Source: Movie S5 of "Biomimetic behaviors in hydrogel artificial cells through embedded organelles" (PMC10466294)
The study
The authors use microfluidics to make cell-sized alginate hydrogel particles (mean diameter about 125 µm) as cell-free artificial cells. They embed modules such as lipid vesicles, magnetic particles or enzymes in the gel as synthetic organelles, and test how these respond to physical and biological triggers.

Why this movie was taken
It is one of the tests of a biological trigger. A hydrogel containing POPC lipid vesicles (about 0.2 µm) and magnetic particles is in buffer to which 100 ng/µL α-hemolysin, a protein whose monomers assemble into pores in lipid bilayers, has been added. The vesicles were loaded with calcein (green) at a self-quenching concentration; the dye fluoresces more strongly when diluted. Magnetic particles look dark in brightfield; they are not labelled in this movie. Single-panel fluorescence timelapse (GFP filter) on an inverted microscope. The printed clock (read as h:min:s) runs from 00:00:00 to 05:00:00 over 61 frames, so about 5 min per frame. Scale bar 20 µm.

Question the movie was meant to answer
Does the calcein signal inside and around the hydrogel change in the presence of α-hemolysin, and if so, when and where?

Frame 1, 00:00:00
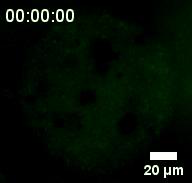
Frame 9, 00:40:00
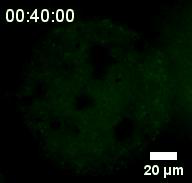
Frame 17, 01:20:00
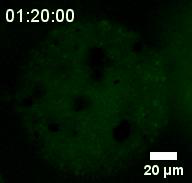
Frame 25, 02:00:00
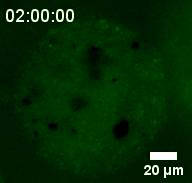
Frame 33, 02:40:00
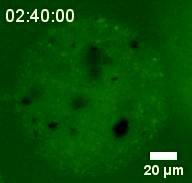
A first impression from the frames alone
Calcein release starts after about an hour, accelerates for two more hours, then slows, although the protein should diffuse in within minutes. Seen: the gel barely brightens until about 01:05. Gel and buffer then rise ever faster, most steeply around 03:00 to 04:00, and more slowly by 05:00 with no plateau. If free dye accumulates, the pool adds up past release, so a steeper slope means the release rate itself grew. Established: alpha-hemolysin must bind and assemble as heptamers, and unhindered protein should cross about 55 µm of gel in minutes. Inference: slow, cooperative assembly on POPC, or monomer capture by outer vesicles or neighbouring beads until these saturate. Dye arriving late from distant beads, and early dye hidden below the image's black level, could mimic part of the curve.

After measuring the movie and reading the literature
Known lag before dye leaks through toxin pores
In one gel bead, dye trapped in tiny lipid vesicles leaks out only slowly for the first hour after a pore-forming protein is added and fastest at about three to three and a half hours; the source paper already plots this delay, shows a prompt rise at a higher protein dose, and explains it by slow pore formation.

The bead holds self-quenched calcein in 0.2 µm POPC vesicles, and the question is when pores let it out. What is missing comes first: nobody measured pore assembly here, and there is no matched calcein test on free vesicles. The cause of the lag is therefore inferred.

The curve itself is real, in one bead of one fully in view. Field brightness rises by 0.03 units per min in the first 65 min, 0.30 at 75-120, 0.65 at 150-210, and 0.585 at 240-300, still climbing at 5 h. Boxes that follow the drifting bead give the same order in 4 of 4 gel regions, with a lag of 99-109 min by tangent.

Three things limit it. The first hour is not silent: the tracked gel centre brightens a little. The buffer is clipped to black until about 01:10, so its sudden appearance is partly display. Movie S6 shows how misleading that can be: it looks dark for 40-60 min, while its plot rises from about 15 min.

For this assay the paper settles whether the lag is genuine. Fig. 5D, from timelapse microscopy with three populations per dose, shows a flat control, a lag at 100 ng/µL, and a prompt rise at 250 ng/µL. The movie roughly follows it, lagging slightly more than the mean. The text names 'a lagged release curve' and explains it by seven monomers per pore and fewer insertion events at low dose. Rapid entry is supported by 70 kDa dextran inside a gel at 1 min (Fig. S11), but that gel is smaller and still dimmer than its surroundings, and dextran does not bind lipid.

Slow pore supply of some kind is the best explanation, about 0.65. Against a universal assembly lag, free FDG vesicles at this dose respond within about 15 min, in a different readout. The movie cannot separate slow assembly from capture of monomers by lipid. Core and ring brighten within about 5 min of each other, and a 15-min delay would have been seen, but free calcein crosses the bead in seconds by estimate, so an inward protein front is not excluded.

One loose end: read by eye, 100 ng/µL takes 14 times longer than 250 ng/µL to reach 1.06-fold but 2.7 times longer to reach 2-fold. A lipid sink would fit; so would mixing time, batches or averaging. The nearest other paper opened, on red cells, links a longer lag in the cold to slow assembly (PMC12794805). The finding is ordinary and already reported.

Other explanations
(1) Monomer capture by outer vesicles or neighbouring beads as the main cause, about 0.2 (part of the pore-supply 0.65). For: a neighbour is in view; by-eye readings of Fig. 5D need 14 times longer at 100 than at 250 ng/µL to reach 1.06-fold but 2.7 times longer to reach 2-fold, so one curve is not a time-stretch of the other. Against: core and ring brighten together, but released calcein mixes over the bead in seconds by estimate, so this test is blind to a protein front. A mixing offset, different batches or averaging could change the early ratio. (2) Black-level clipping: about 0.05 as whole cause, certain in buffer. For: a check, and S6 shows such a false lag. Against: the unclipped gel lags; Fig. 5D shows about 1.03 at 50 and 1.06 at 75 min. Normalised plot v movie: 0.022 v 0.009 at 50 min, 0.089 v 0.076 at 100, 0.306 v 0.258 at 150, 0.809 v 0.782 at 250, so the movie lags slightly more than the mean. (3) Dye from other beads, out-of-focus light: about 0.15 as an important contributor. For: widefield; gel and buffer rise at nearly equal slopes. Against: prompt rise at 250 ng/µL in the same assay. (4) Spontaneous leak or lamp drift, below 0.05: flat control. (5) Self-quenching hiding early partial loss: possible, untested.

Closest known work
PMC10466294 (source, opened): same experiment, lag, dose dependence and heptamer explanation; nothing is left as new except the unproved shape mismatch between doses. Nearest other paper, PMC12794805 (opened, passages): α-HL assembly on red cells; longer haemolysis lag at 10°C, with the hypothesis that protomers lack time to oligomerise; same idea, but cells and temperature rather than POPC in gel. PMC5666378 (opened, passages): α-hemolysin releases self-quenched calcein from liposomes, less when oligomerisation is inhibited; other lipids, no gel, no lag in the passages read. PMC10953582 (opened, passages only): no release kinetics in what was returned.

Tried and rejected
Phase-correlation drift tracking failed because it locked to compression blocks; replaced by following the dark aggregate. The fixed-box rise of the gel centre from 13 to 24.5 green levels in the first hour is partly drift: in tracked luma it is 13.6 to 16.6. Depth timing passes a 15-min delay control but cannot reveal a protein front because dye mixes fast. Gel-minus-buffer luma excess (about 10, then 18 at 140-160 min, then 14) could mean dequenching then emptying, but clipping and colour nonlinearity affect it, so it is not claimed. S6 as a free-vesicle lag test: clipped, enzyme-coupled, different cargo. Nine searches found no closer POPC-in-gel case; abstracts only, so not exhaustive.

